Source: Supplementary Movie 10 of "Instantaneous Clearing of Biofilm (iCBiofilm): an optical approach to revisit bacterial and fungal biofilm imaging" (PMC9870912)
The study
The authors make thick microbial biofilms transparent by soaking them in a medium that matches their refractive index, so that the whole depth can be imaged by fluorescence microscopy, including in living, unfixed biofilms.

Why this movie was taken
It is one of three movies testing whether the method can follow antimicrobials acting on a living biofilm; the companion movies use PBS or vancomycin. Here a pre-formed biofilm of Staphylococcus aureus MR23, a methicillin-resistant clinical isolate, is treated with nisin A, an antimicrobial peptide from Lactococcus lactis. LIVE/DEAD staining: Syto 9 (green, labelled Live) enters all cells; propidium iodide (red, labelled Dead) enters only cells with damaged membranes. After a title card, a single 3D rendering is shown in a box with axes in µm (about 650 µm per side, z marked to 110 µm). Scale bar 200 µm. The printed clock reads 1 h in the last frame; the frame interval is not stated.

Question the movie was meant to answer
How does live/dead staining across the biofilm behave over time during nisin A treatment, and is it the same everywhere?

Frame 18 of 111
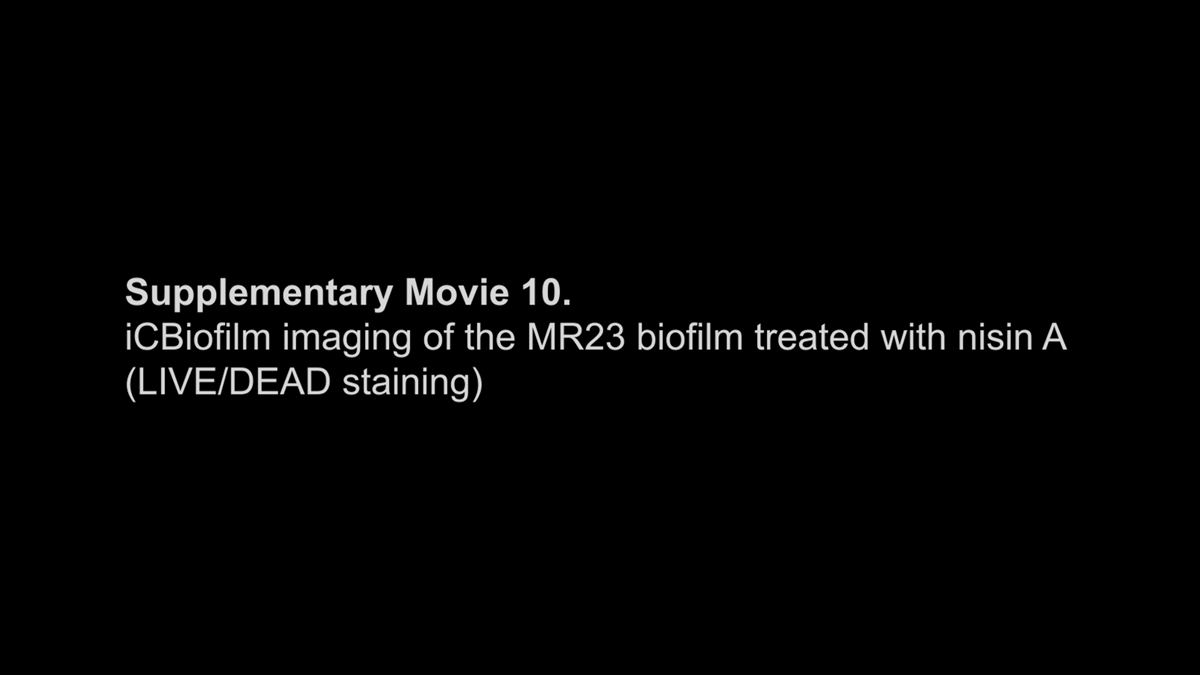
The system is a living biofilm of Staphylococcus aureus MR23, a methicillin-resistant isolate: cocci growing as a surface-attached community within an imaged volume about 110 µm deep, held together in staphylococci generally by proteins, polysaccharide and extracellular DNA. Cells deep in such communities typically get less oxygen and nutrient, grow slowly and tolerate antibiotics that need active growth. Methicillin resistance, usually due to the alternative transpeptidase PBP2a, should not block nisin A. From other work, this cationic peptide binds the pyrophosphate of lipid II, the membrane-anchored cell-wall precursor, then inserts and assembles pores; ions leak out, membrane potential collapses, and wall synthesis also stalls.

The stains read out that injury. Syto 9 enters every cell, while propidium iodide enters only cells with breached membranes and there tends to displace or quench Syto 9, so a killed cell should shift from the Live to the Dead signal. The experiment asks how fast this happens and whether it is uniform, or whether peptide delivery through the matrix, or differences among cells, leaves protected regions. Propidium iodide can also bind extracellular nucleic acids around intact cells (PMC6482146), so Dead signal is not purely a cell count.

This frame is only the title card, naming strain, peptide and stain; it shows no cells, so the biofilm's starting viability is still unknown.

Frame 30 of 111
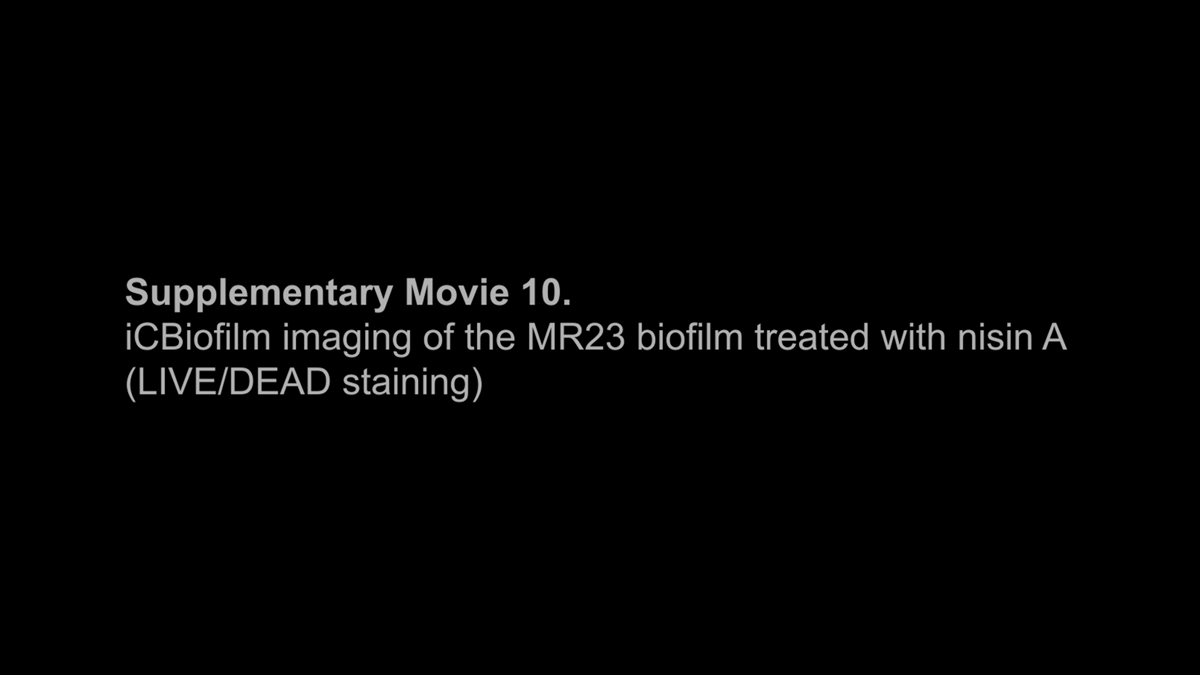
The biofilm has still not appeared: only the title card is shown, so this interval says nothing about membrane damage, and neither its starting viability nor any response to nisin A can be read yet.

When the cells do appear, the first view will matter as a baseline. Mature staphylococcal biofilms usually already contain some dead cells and extracellular DNA, so Dead signal present at the outset would not by itself show killing by the peptide; a later rise in propidium iodide, with loss of Syto 9 in the same place, would be better evidence. The pattern would help too: a front advancing from the exposed surface would suggest that delivery limits killing, perhaps because the cationic peptide is held up by anionic matrix or bound by the first cells it meets, whereas scattered survivors would point to differences between cells.

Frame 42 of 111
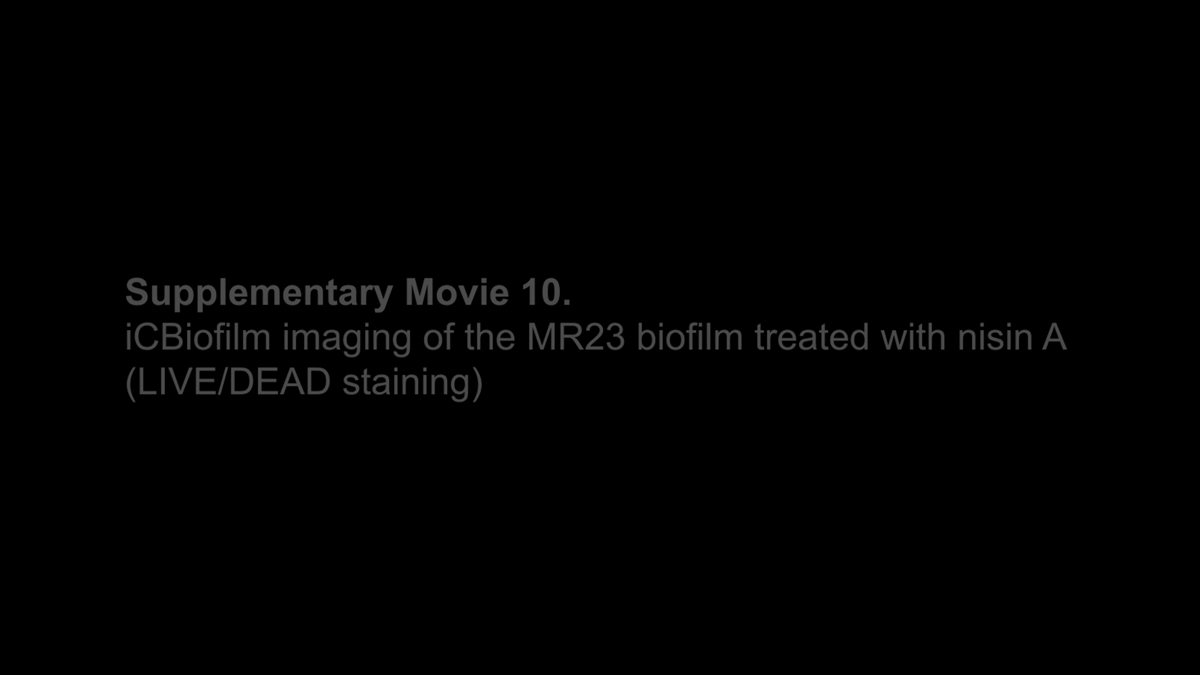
The biofilm is still out of view: the title card is only fading out, so neither Syto 9 nor propidium iodide has been shown and nothing can yet be said about how MR23 cells respond to nisin A. The fade is an editing effect and carries no information about treatment time.

One point will help in reading the first view. From other work, nisin pores can depolarise susceptible cells within minutes, but propidium iodide is larger than the ions that leak first and reports a wider breach, so Dead signal may lag behind the loss of membrane potential. Cells that still look Live early on could therefore already be injured, and only the later course would separate delayed staining from real survival. The companion PBS movie is the control for death caused by the clearing medium, dyes or illumination.

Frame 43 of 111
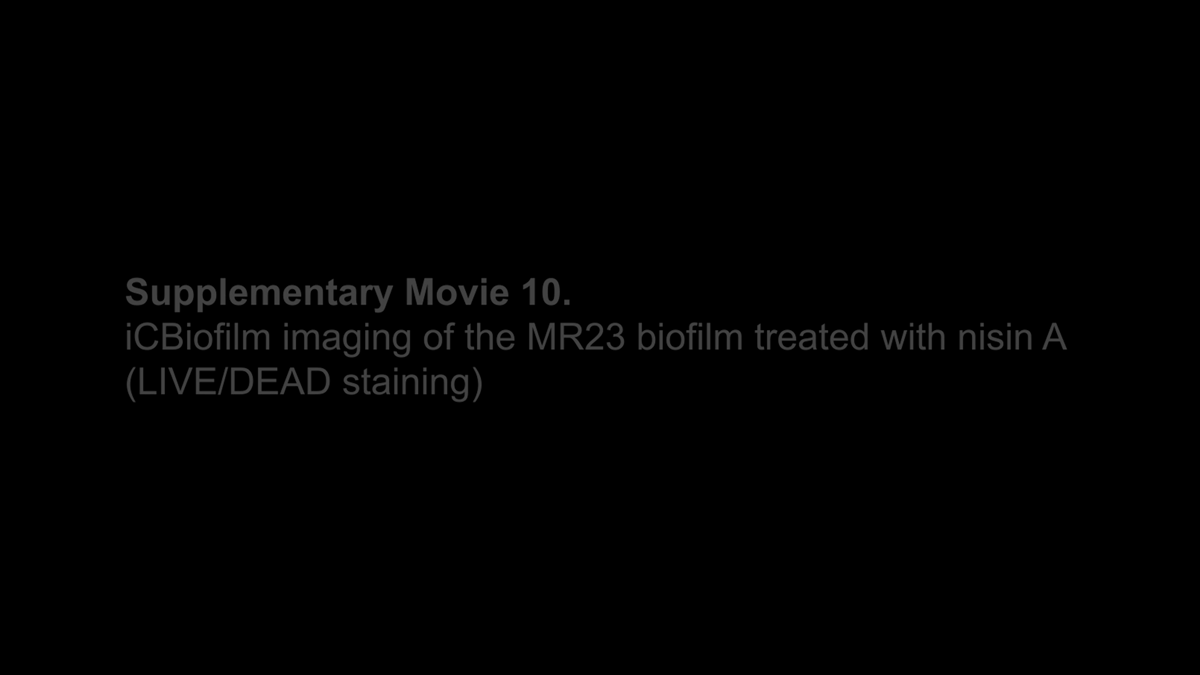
The MR23 biofilm is still not in view: the title card has only dimmed a little further, so neither Live nor Dead signal has been shown and this interval adds no evidence about nisin A. The cells' starting viability, and whether membrane damage is uniform or patchy, remain open until the first rendering appears.

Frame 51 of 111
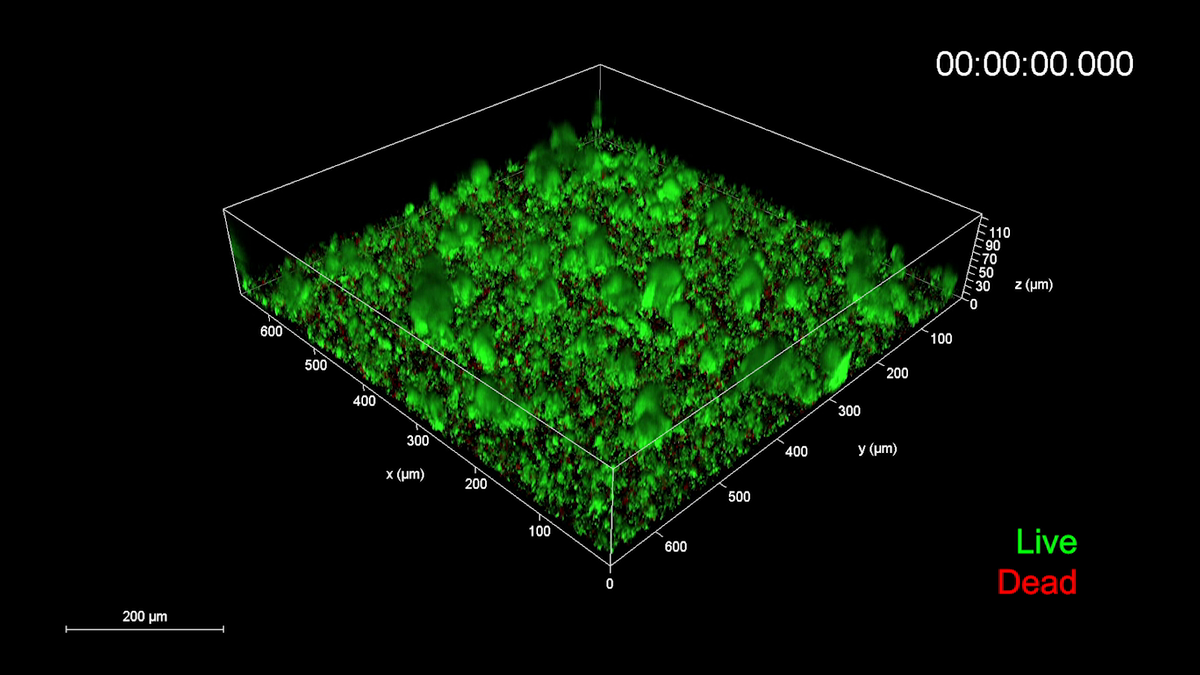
At clock zero nearly all the visible MR23 cells still exclude propidium iodide, so most of the biofilm enters the experiment with intact membranes: Syto 9 dominates and Dead signal covers only about 3% of the visible stained area. The cells form a low, granular lawn studded with rounded mounds, many tens of µm across and the tallest reaching well up the box. Such mounds probably arise where cells divide in place and matrix keeps the daughters together.

Sparse Dead specks already lie in the lawn between mounds, while the mound surfaces look almost wholly Live. The specks probably include cells that died during growth, and perhaps extracellular DNA; the companion PBS biofilm also begins with about 1–2% Dead signal, so no peptide is needed to explain them. Very early nisin action cannot be excluded, as the exact moment of addition is not shown. Dead cells inside mounds could be hidden behind the Live surface in this rendering. Mounds and lawn now offer a direct test of whether thick clusters delay the peptide.

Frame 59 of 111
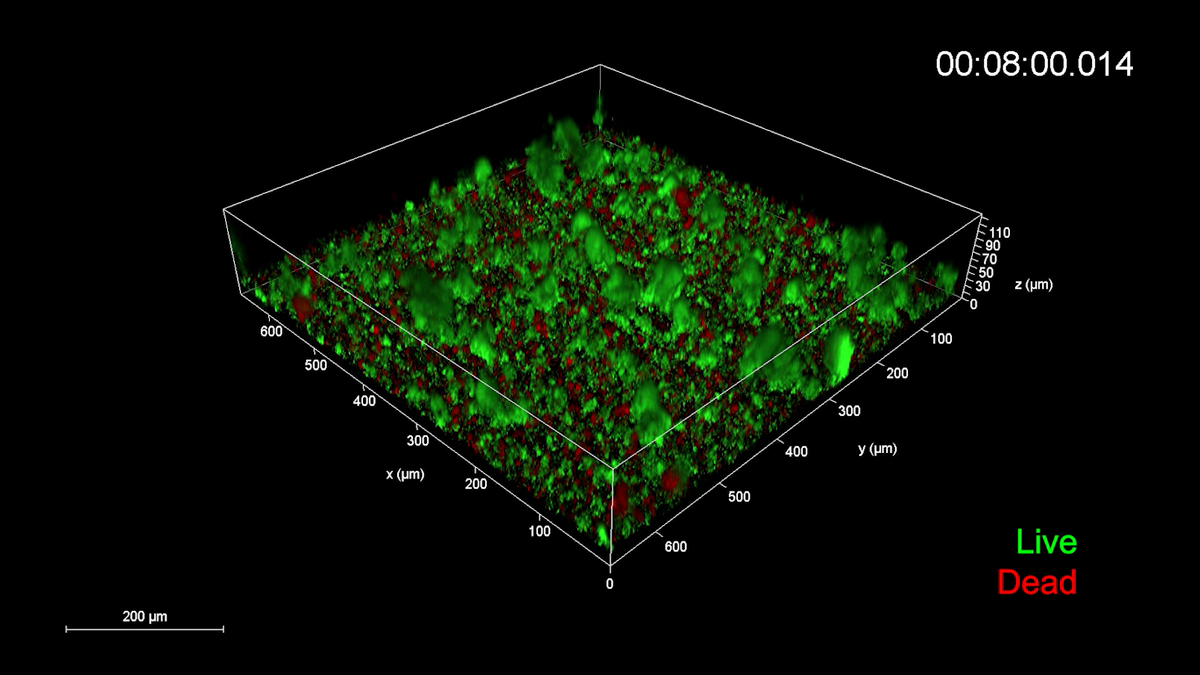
MR23 cells in the lawn are losing membrane integrity within minutes, while most large mounds still exclude propidium iodide. Dead signal changes little for the first 2–3 minutes, then climbs from about a tenth of the stained lawn at 4 minutes to a quarter by 8 minutes, as many small patches where Syto 9 has faded. The PBS biofilm loses about 15% of its Syto 9 over the same 8 minutes yet stays near 2% Dead, and the vancomycin one stays below 1%. Some Live fading is therefore not death, but the Dead gain is specific to this treatment and fits nisin pores. The early delay may reflect peptide arrival, pore assembly, or propidium entry lagging behind ion leakage.

The response is patchy, with no front sweeping across the lawn. Mound surfaces face the medium yet remain mostly Live, so slow diffusion from above cannot alone explain their survival; dense cells and matrix may bind more peptide, or these cells may differ physiologically.

A few sizeable clusters turn Dead early, so size alone may not protect. One near the front edge arrives abruptly at 3 minutes, already partly Dead, and converts further over the next 5 minutes; another Dead mass appears at the front corner in a single minute. These may be loose, displaced clusters rather than anchored mounds that failed.

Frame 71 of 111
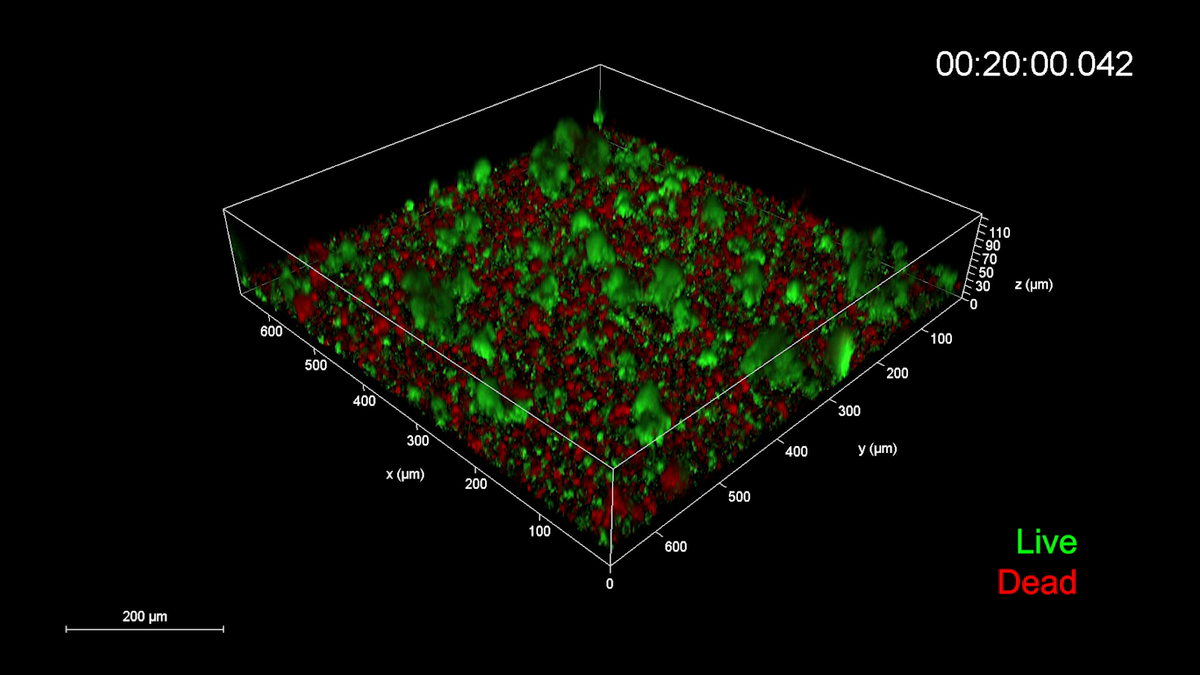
MR23 cells in the lawn keep losing membrane integrity, and between 8 and 20 minutes Dead signal goes from scattered patches to the dominant signal between mounds. The conversion is progressive: new patches keep appearing among older ones while Syto 9 thins in the same areas. If all lawn cells met the same effective dose, they would probably switch more closely together, so local peptide access, lipid II availability or cell state probably varies. Many patches span far more than one coccus, suggesting that neighbouring cells in a microcolony share similar exposure or physiology.

Most large mounds remain predominantly Live, sharpening the contrast with the lawn, though a few smaller ones have lost Live area at their margins, hinting at slow inward damage. Some small clumps also still exclude propidium iodide, so height is not the only protection. Most of the architecture stays in place, so permeabilisation has not caused wholesale dispersal; matrix and residual cell walls probably hold dead cells there.

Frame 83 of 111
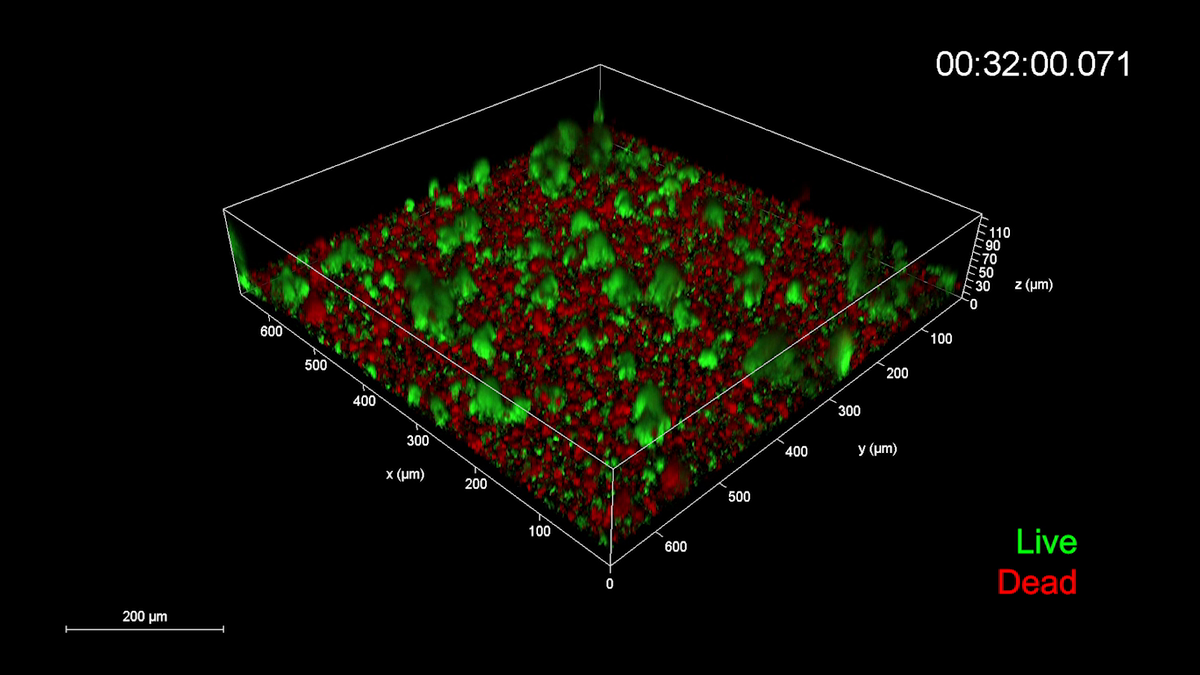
The surviving MR23 cells are now largely confined to the mounds, because permeabilisation of the lawn continues from 20 to 32 minutes, more slowly than before: Dead signal goes from about 60% to 76% of the stained lawn as many small Syto 9 clumps thin out, though scattered Live specks remain. Those late-switching cells suggest a spread of susceptibility or local peptide exposure, though some may have been injured earlier and only now admit propidium iodide.

Most large mounds keep their shape and Live signal, but slow inward damage has begun in some. In roughly a third the Live outline draws back at the upper margin or where the mound meets the lawn, and Dead signal takes the lost ground; mounds in PBS show no such retreat. Several mound bodies nevertheless look brighter with Syto 9. Vancomycin-treated mounds brighten over the same period too, without Dead gain, so this probably reflects dye loading, redistribution or imaging rather than growth or recovery. Propidium iodide could still be depleted or hidden deeper inside, so Live means not visibly permeabilised, not proven able to regrow.

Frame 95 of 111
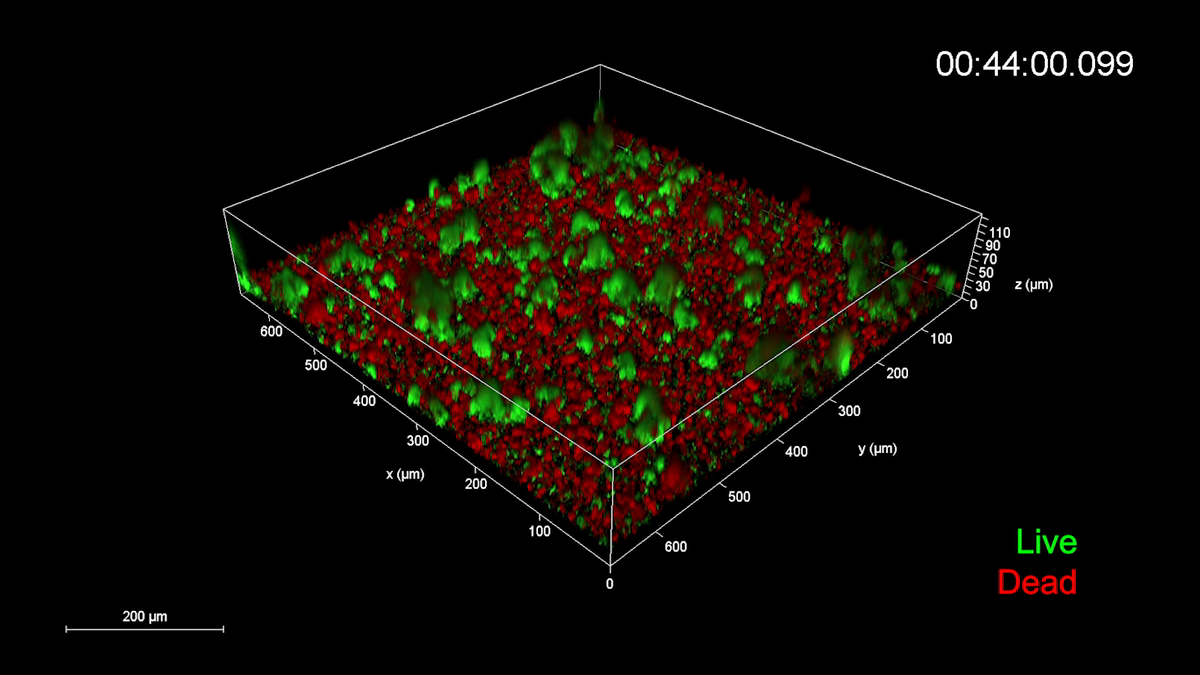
Killing of MR23 in the lawn has slowed to mopping up, while the mounds begin to yield more widely. Between 32 and 44 minutes the remaining small Syto 9 clumps in the lawn keep shrinking and Dead signal rises only from about 76% to 83% of the stained lawn, far less than between 8 and 20 minutes. This looks like a fast phase followed by a slow tail, as expected if the susceptible lawn cells are nearly exhausted. Free nisin may also be running down as it binds lipid II, membranes and anionic matrix; the movie cannot separate these.

Most mounds remain predominantly Live, but more than a third now clearly dim in Syto 9 and gain Dead signal together, and this is not limited to the tallest. The change is stronger in upper halves than near bases, and in one large mound a hazy Dead margin already covers the upper outer flank while Live signal persists below it. Bleaching is an unlikely main cause, since mounds in PBS hold their Syto 9 signal over the same minutes. Protection is therefore partial, with damage probably working inward from exposed surfaces.

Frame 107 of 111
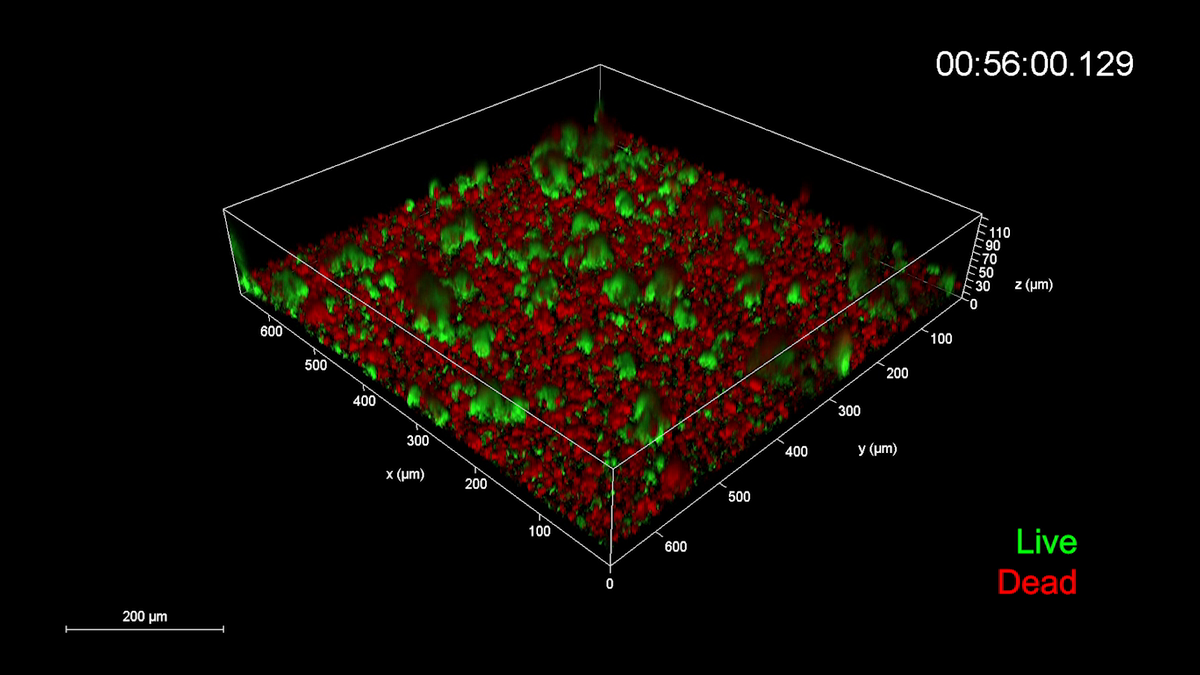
MR23 mounds of all heights are now losing membrane integrity, so their protection is partial. Between 44 and 56 minutes about two thirds of them dim further in Syto 9 while gaining Dead signal, most clearly over their upper parts, and brighter Live patches persist near their bases. Mounds in PBS keep or slightly gain Syto 9 over the same period, so bleaching does not explain the loss. The Live outlines draw down from the apex behind a hazy Dead margin. This is a diffuse inward retreat rather than a sharp front, as if outer cells are breached a few at a time before those within.

Tops and outer flanks face the most medium, so slow peptide penetration, or its capture by outer cells and matrix, could explain this order. Yet mounds of similar size differ widely in how far they have gone, so packing, matrix or cell state probably matters too.

The lawn changes little: Dead signal is nearly continuous, with a few Live specks thinning. Most mounds still carry Live signal nearly an hour in, though regrowth was not tested.

